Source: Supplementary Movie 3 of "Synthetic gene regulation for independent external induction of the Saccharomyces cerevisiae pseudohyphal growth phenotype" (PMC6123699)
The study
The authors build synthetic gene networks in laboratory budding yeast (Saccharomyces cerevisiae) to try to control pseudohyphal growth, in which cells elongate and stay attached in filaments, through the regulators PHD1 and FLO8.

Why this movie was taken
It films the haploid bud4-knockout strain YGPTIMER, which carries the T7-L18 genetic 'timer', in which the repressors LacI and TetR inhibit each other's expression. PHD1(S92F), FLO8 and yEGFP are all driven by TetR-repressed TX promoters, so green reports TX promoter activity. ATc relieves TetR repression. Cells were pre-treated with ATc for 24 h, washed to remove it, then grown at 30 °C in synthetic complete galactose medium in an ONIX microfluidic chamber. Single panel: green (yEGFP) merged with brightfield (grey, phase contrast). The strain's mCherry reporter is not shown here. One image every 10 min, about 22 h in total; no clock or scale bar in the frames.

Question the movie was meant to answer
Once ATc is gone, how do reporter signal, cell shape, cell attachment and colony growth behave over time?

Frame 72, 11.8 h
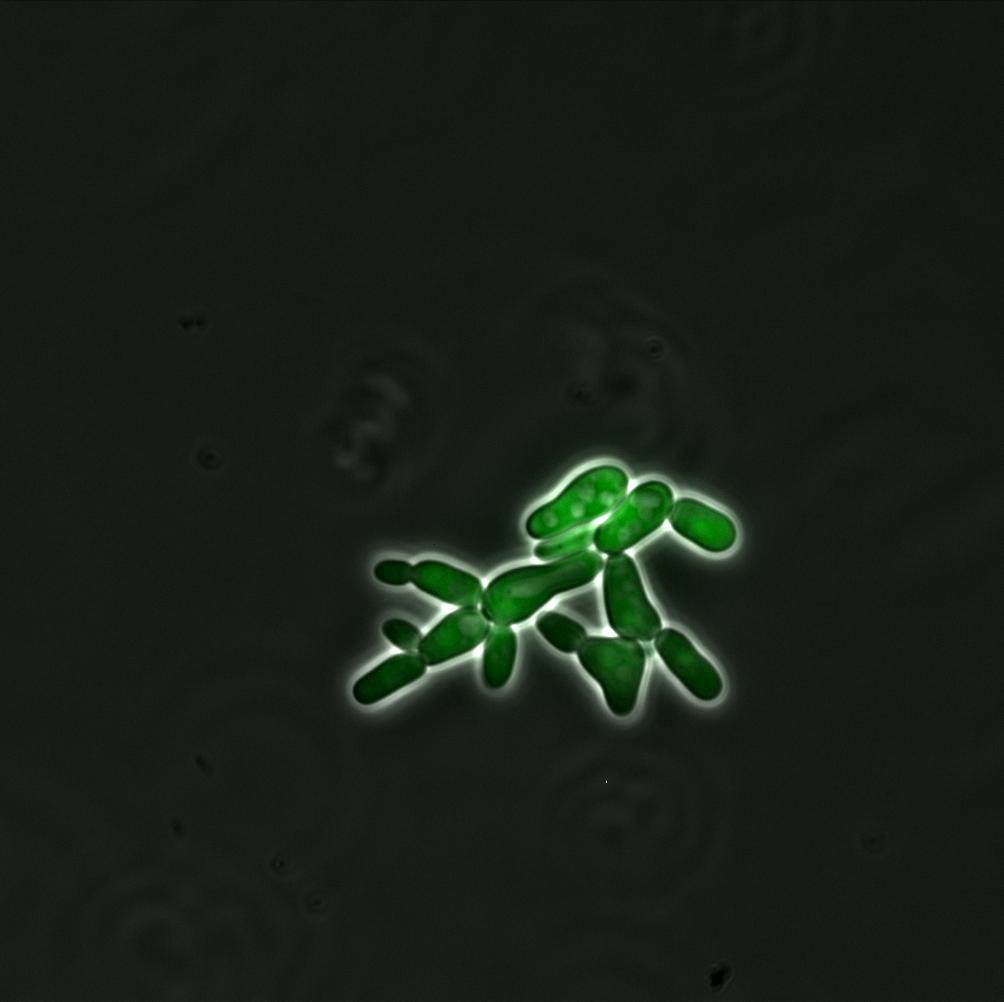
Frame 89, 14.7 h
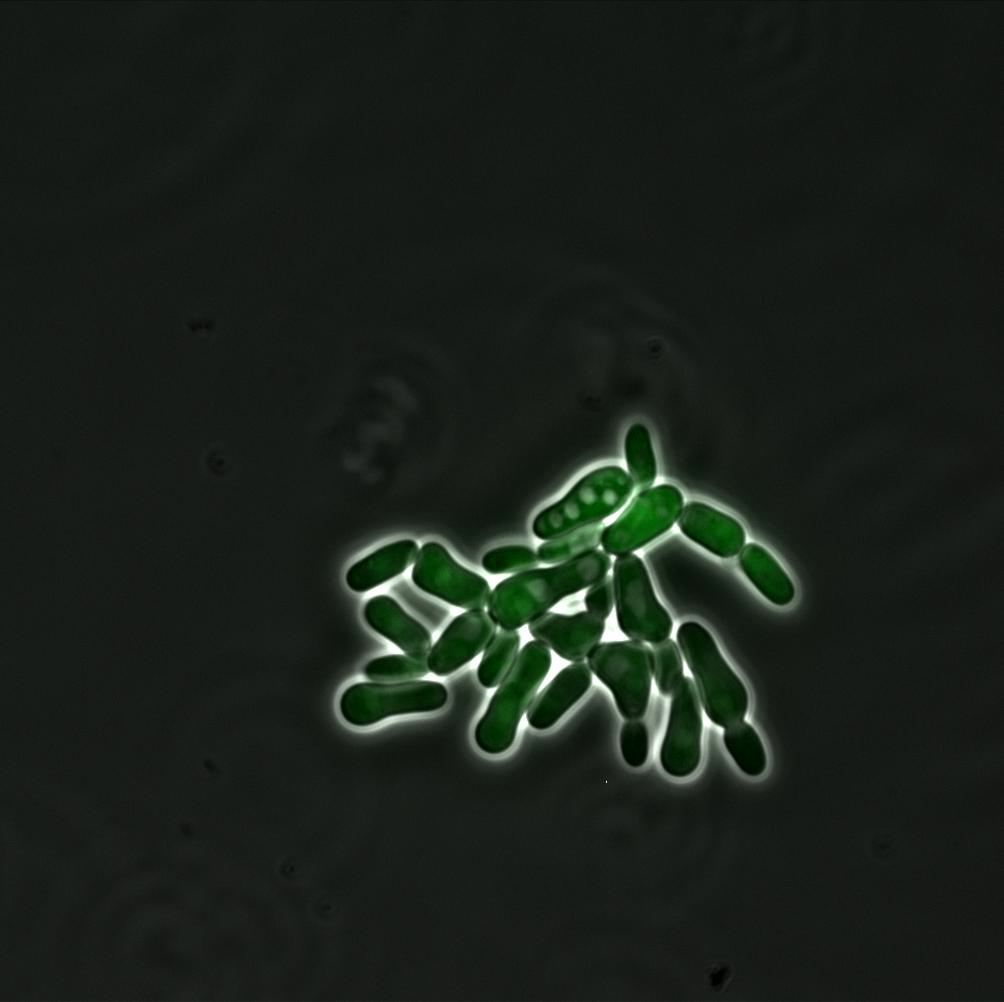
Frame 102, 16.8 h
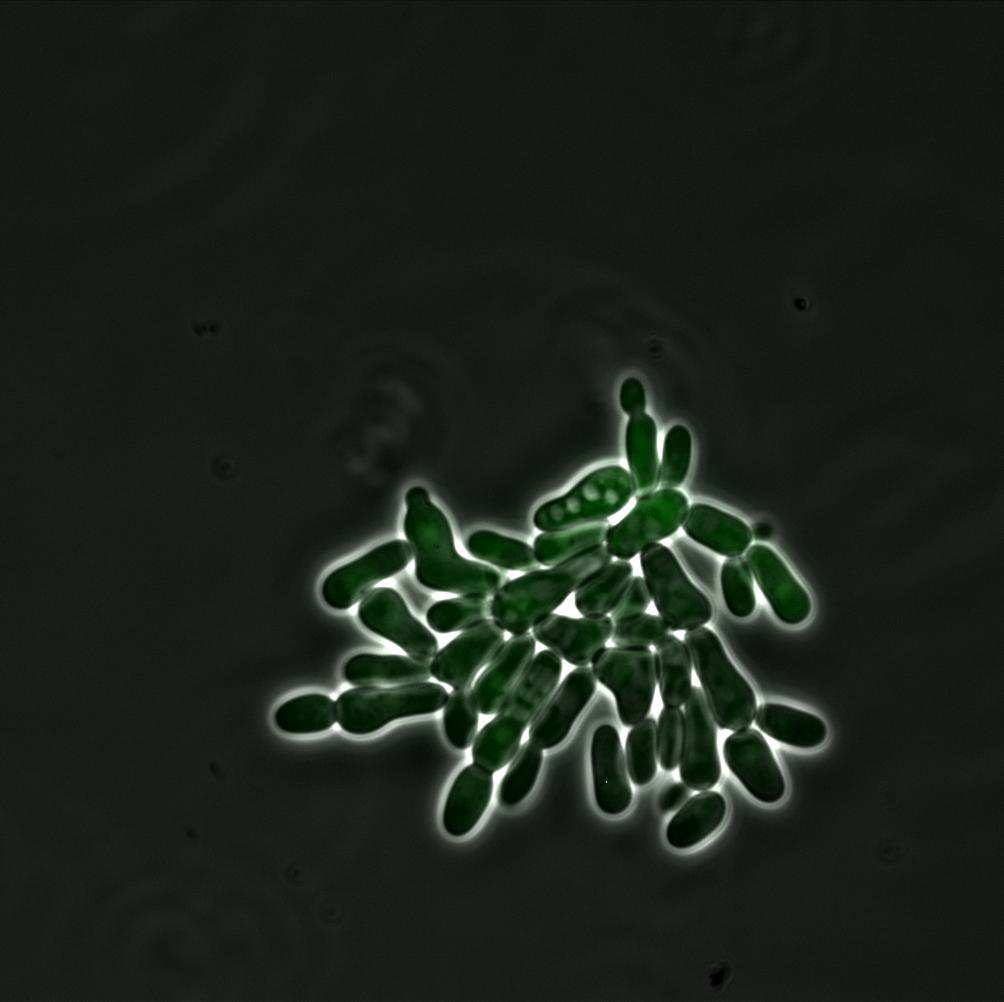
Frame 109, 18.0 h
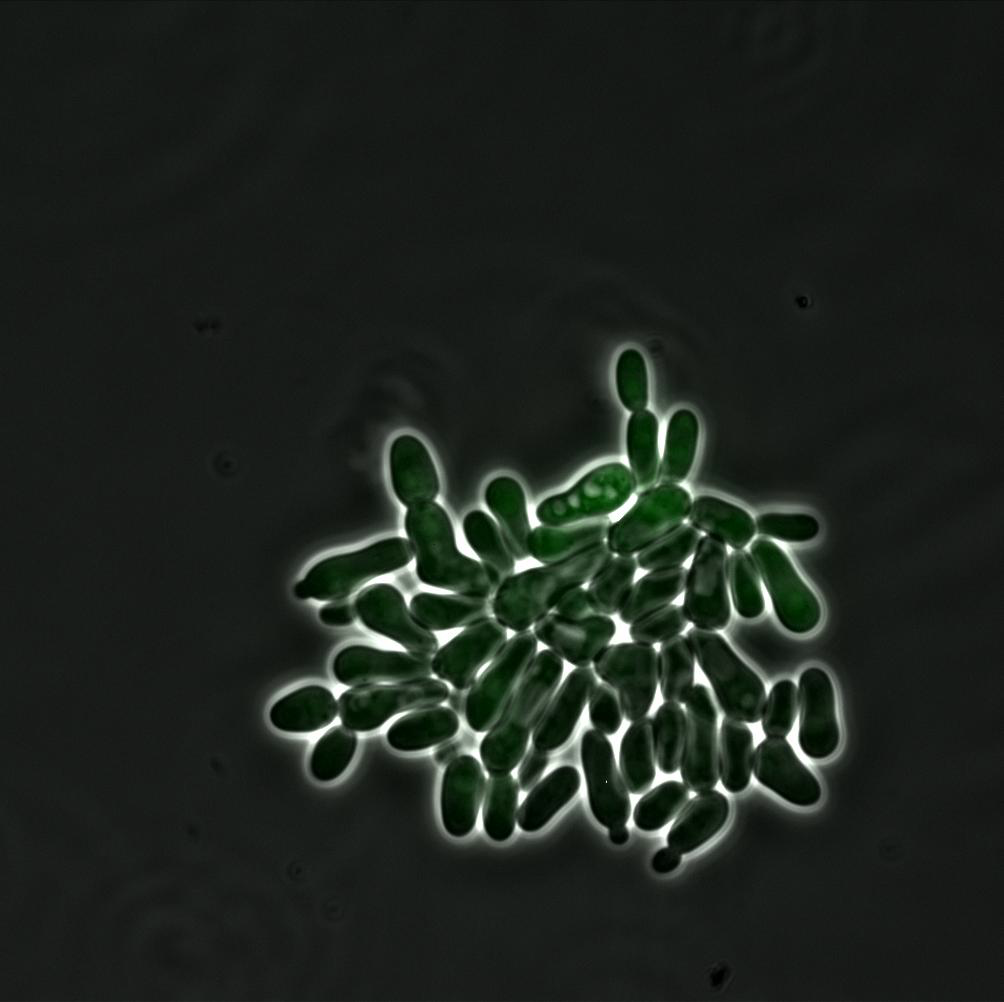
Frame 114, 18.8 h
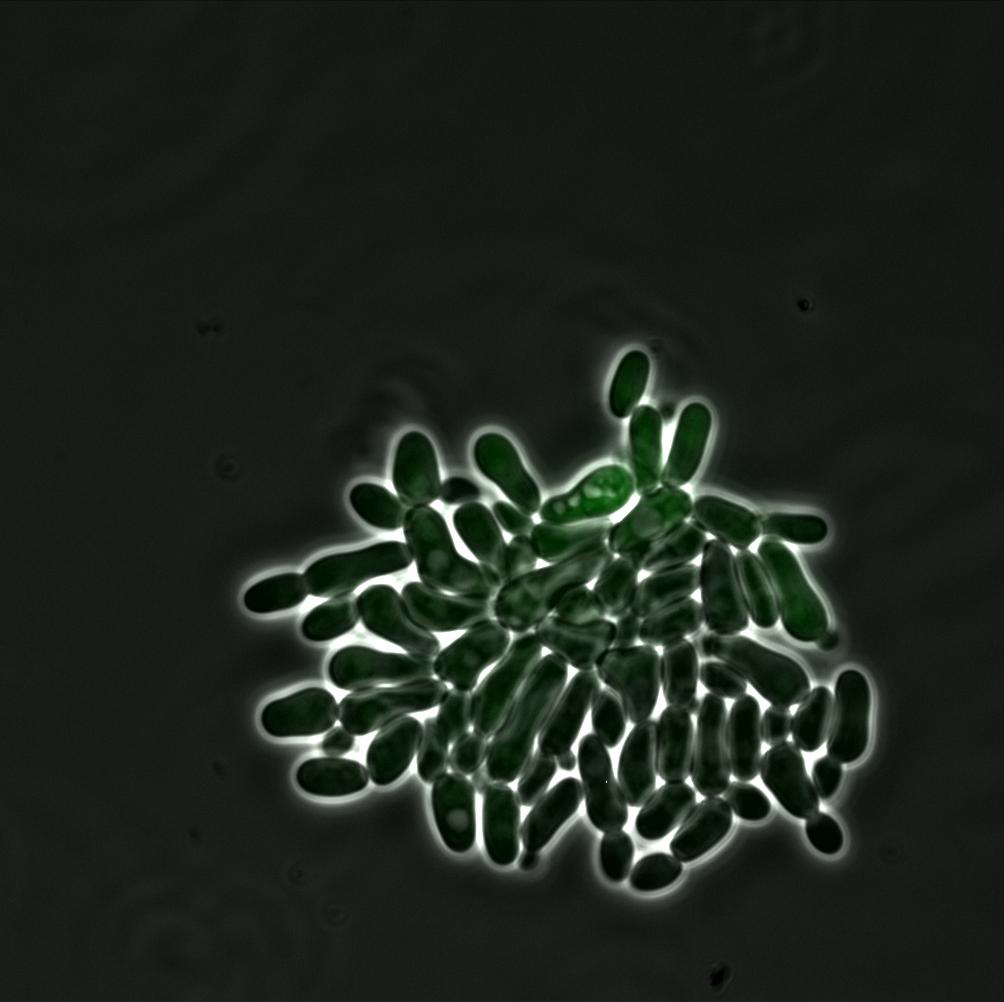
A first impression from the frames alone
One founder keeps the old reporter state and does not follow its relatives through the switch. The rod becomes heavily vacuolated from about 9.8 h, dims for hours without enlarging, then stops dimming and ends as the brightest cell. By the notes, the companion movie shows little mCherry in it while mCherry rises around it. A non-dividing cell that cannot dilute LacI would be expected to stay in the induced state. A failing cell that can no longer synthesise either reporter would look similar, and dying yeast can also autofluoresce, so the late signal may not all be yEGFP. Shrinkage by about a third would concentrate whatever protein remains.

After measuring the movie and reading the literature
One arrested yeast cell: greenest, but not preserved
One founder yeast cell that stopped dividing ends as the greenest in its colony with little red, but it had already lost about four fifths of its green without dividing and then shrank and turned pale, so its final brightness is better read as the remnant of a failing cell than as a preserved genetic state.

The deciding tests, a viability dye, an autofluorescence control and healthy cells arrested after washout, cannot be run on these movies, so cause and death remain inferred, from one cell.

The first reader's description of the rod-shaped founder largely holds. It fills with vacuoles, stops enlarging, is never clearly seen to bud, and ends greenest: none of 151 other segments is greener at 21.5 h. Its red is low but not the lowest, since 7 of the 151 are less red. Low red therefore does not single it out.

What the movie does not support is that it keeps the old reporter state. A cell with an active TX promoter and no division should hold or increase its yEGFP. Instead total green fell from 625 to 130 thousand units between 3.8 and 15.8 h, while its outline stayed at about 3,400-3,800 pixels. Early saturation means the true fall is at least that large. Bleaching could contribute, although loss almost stopped after 16 h with imaging continuing.

Against an over-strong version of my reading, the rod was never dim for the colony. At 15.8 h it was fourth greenest of 31 and 1.6 times the median. It had, however, fallen to half the level of cell 1, the mother beside it, which was already reddening (40 versus 78).

Between 16.8 and 21.3 h its area dropped 38% and total green fell 12%, so shrinkage explains the rise of the mean from 39 to 58. Relatives kept dimming, which left it on top. Total red stayed low, with a late rise of about 29% that might be neighbour glow, autofluorescence or slight mCherry. Cell 1's red went from about 15 to above 120.

In the same hours the cell looks unwell. Its cytoplasm was as phase dark as cell 1's until 16.8 h, then paled from 4 to 24 units by 22 h; cell 1 stayed at 0-5. Vacuoles lost their round outlines. I infer arrest, failing expression and probable death. The paling follows most of the green loss, so early failure is supported only by arrest and vacuoles. Passive persistence of LacI is not excluded.

Fig. 6c of the source paper already hatches this cell in red as the one that arrests and never gives a daughter, and Fig. 6b displays its colours. The text does not discuss its reporters or decline. No independent repeat exists: Movie 4 is the same cell, and Movies 1 and 2 lack the reporters. The remaining value is a caution: final brightness alone does not show a retained state.

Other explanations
1. Active retention of the induced state through undiluted LacI (first reader). For: no division, low mCherry, 1.6 times the median green at 15.8 h. Against: a working TX promoter in a non-dividing cell should hold or raise a stable yEGFP, yet integrated green fell about 80%. This assumes bleaching or turnover did not outpace synthesis, which is untested. 8%.
1b. Passive persistence of LacI in a cell whose TX output has stopped. Compatible with the best explanation and not separable from it here. 10%.
2. Late green is partly autofluorescence of a dying cell. For: integrated half-life about 7.6 h up to 13.3 h, then about 18 h after 16 h, as on reaching a floor; late rise in red. Against as sole cause: smooth continuation from the yEGFP decay, and cytoplasm still greener than vacuoles. As a contributor 40%.
3. Photobleaching caused most of the dimming. For: 1 s green exposure every 10 min. Against: loss nearly stops after 16 h with imaging continuing. The colony total stays roughly level, but new synthesis and autofluorescence enter it. 15%.
4. Defocus or overlap. For: global dips at frames 54 and 84. Against: vacuole edges sharp through 16.8 h, trends last hours. 5%.
5. Slower, ordinary switching within the spread of the colony. For: 7 of 151 segments are less red. Against: none of 151 is as green, and none of the compared cells was seen to shrink and pale, although only cell 1 was followed for this. 10%.
Rivals are not mutually exclusive, so figures do not sum to one.

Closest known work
Nearest, PMC6123699 (source paper, opened): the same cell and its arrest, marked in Fig. 6c. Left as new: measurement of its two reporters, shrinkage and paling, in one cell.
PMC9518899 (opened passages): circuit products lost by degradation plus growth dilution; toggle switches resist growth dilution better than self-activation. Same principle as the retention idea, but a model of growing cells, not an arrested yeast.
PMC9444243 (opened passages): single yeast in microfluidics with arrest and death calls and integrated GFP; no two-state circuit.
PMC10950784 (opened passages): membrane damage and yeast lifespan; no matching reporter result in those passages.
PMC2377270 (abstract only): GFP dilution to recognise non-dividing E. coli.
PMC3658268 (abstract only): G1-arrested yeast daughters under metal limitation, with vacuole asymmetry.
Three searches on dying-yeast green autofluorescence gave no directly matching paper.

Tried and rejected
My first wording called the rod the least red cell; segment counts refuted it (7 of 151 less red at 21.5 h), and it is withdrawn. Patch percentages used for rank are replaced by segment counts. Early-frame colony percentiles are contaminated by background and are not used. Colony-total green as a bleaching control is not decisive because it includes new synthesis and autofluorescence. A membrane-leak event at frames 82-84 was considered and dropped: a colony-wide dip coincides and the phase image is unchanged. Cell 1 as a healthy non-dividing control was not used: it buds by 13.5 h and may have budded near 11 h; its hand-placed disc is noisy. Movies 1 and 2 cannot test reporters.

